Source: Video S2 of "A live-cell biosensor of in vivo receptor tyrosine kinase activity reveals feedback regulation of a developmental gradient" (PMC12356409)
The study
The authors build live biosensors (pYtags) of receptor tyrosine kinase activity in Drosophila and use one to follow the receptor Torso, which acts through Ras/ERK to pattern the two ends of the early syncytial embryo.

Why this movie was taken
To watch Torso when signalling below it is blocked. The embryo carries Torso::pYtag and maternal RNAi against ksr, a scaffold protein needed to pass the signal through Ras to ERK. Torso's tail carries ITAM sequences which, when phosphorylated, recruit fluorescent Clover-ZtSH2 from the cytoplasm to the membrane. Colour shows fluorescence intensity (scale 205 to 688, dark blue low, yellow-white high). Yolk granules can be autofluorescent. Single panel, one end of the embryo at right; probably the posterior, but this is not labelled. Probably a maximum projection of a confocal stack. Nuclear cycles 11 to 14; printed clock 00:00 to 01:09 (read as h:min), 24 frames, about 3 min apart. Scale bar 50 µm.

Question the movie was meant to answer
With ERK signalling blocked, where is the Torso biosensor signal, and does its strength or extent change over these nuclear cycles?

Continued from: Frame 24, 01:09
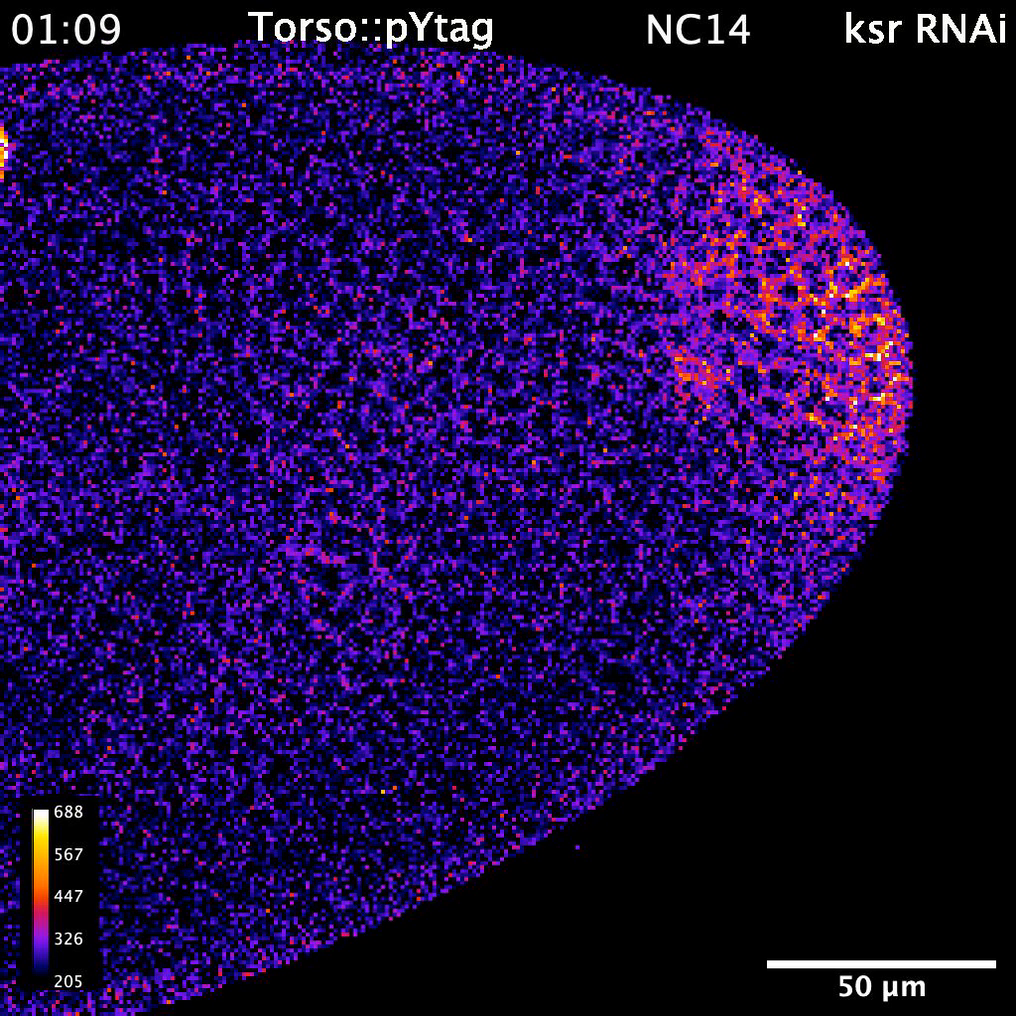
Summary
Torso is a receptor tyrosine kinase on the single membrane shared by syncytial nuclei. From other work, its ligand is activated near the poles, so Torso signals there through Ras and ERK. The biosensor reports Torso phosphorylation upstream of the KSR step. Torso was already active at this pole at 00:00 and stayed so to 01:09. The active receptors were repeatedly rearranged: Clover-ZtSH2 gathered into strands by 00:06, loosened by 00:12, formed arcs in NC12 (00:15), a mesh in NC13 (00:27–00:45), a continuous cap at 00:51 and a finer mesh in NC14 (from 00:54). The spacing fell from about 18 µm in NC12 to 11 µm in NC13 and 7 µm in NC14, as expected of furrows around nuclei that double each cycle. Furrows retract at anaphase [PMC5786337], so most of this rearrangement needs no change in phosphorylation. Cortex and cytoplasm swung poleward around the mitoses (00:12, 00:27, 00:54) and back afterward (00:15, 00:30–00:36, 01:06–01:09), like the known nuclear swing [PMC8641897]. Yolk-like granules had largely left view by 00:51 and faded around 01:00, as the cortex probably cleared.

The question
The movie largely answers this. Under ksr RNAi, Torso activity stays at the pole, strongest over roughly the last 25–30 µm, with a weaker haze or patch up to about 70 µm inward (00:00, 00:15, 00:51, 01:09). Total signal fluctuates, lowest at 00:27–00:30 and again low at 00:48, with marked rises at 00:33 and 00:51–00:54. Over the whole movie the haze beyond about 40 µm fades, while the last 20 µm ends at least as strong as it began, so the domain becomes slightly more terminal. It never spreads steadily into the trunk, although one flank is dimmer from 00:27 onward. In the study's wild-type movie, shown on the same scale, signal above the trunk falls by more than two-thirds between NC11 and NC14. Continued Torso activity therefore does not need ERK output, if the knockdown works, and ERK output may normally reduce it. That rests on one embryo each. The wild-type tip also has an unlabelled rim, probably pole cells, that is absent here, so the view or the end imaged may differ. Membrane shape, flow and focus limit intensity comparisons.

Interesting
1. Active Torso alternates between furrow lines and a diffuse cap, loosening late in NC11, NC12 and NC13 (00:12, 00:24, 00:48–00:51). The wild-type embryo does the same, so this does not depend on ksr. I am confident that furrow cycles reorganise receptor-bearing membrane, less sure why the cap brightens at 00:51. Imaging a membrane marker and histone together would separate added membrane from added phosphorylation.

2. The tip keeps its signal in NC14 under ksr RNAi, whereas wild type has lost most of its own by then. ERK-dependent feedback on Torso or its ligand could explain this; a difference in view or between individual embryos could too. I am moderately sure of the difference. Several embryos of each genotype, with the imaged end identified and a total-Torso marker, would test it.

3. The cap becomes lopsided around the NC12–13 mitosis (00:15 versus 00:27), and one flank is still weaker at 01:09. The cortex moved partly sideways then, which could shift receptors relative to their ligand, or ligand could be uneven. I am moderately sure of the asymmetry, though tilt or focus could contribute. Multi-view imaging of oriented embryos would help.

4. A patch 43–70 µm from the pole moves with the cortex and reappears through NC14. It could be weakly active Torso gathered at furrow junctions, or non-receptor signal. I am unsure which. Unphosphorylatable ITAMs or loss of Torso-like, beside a membrane marker, could distinguish them.

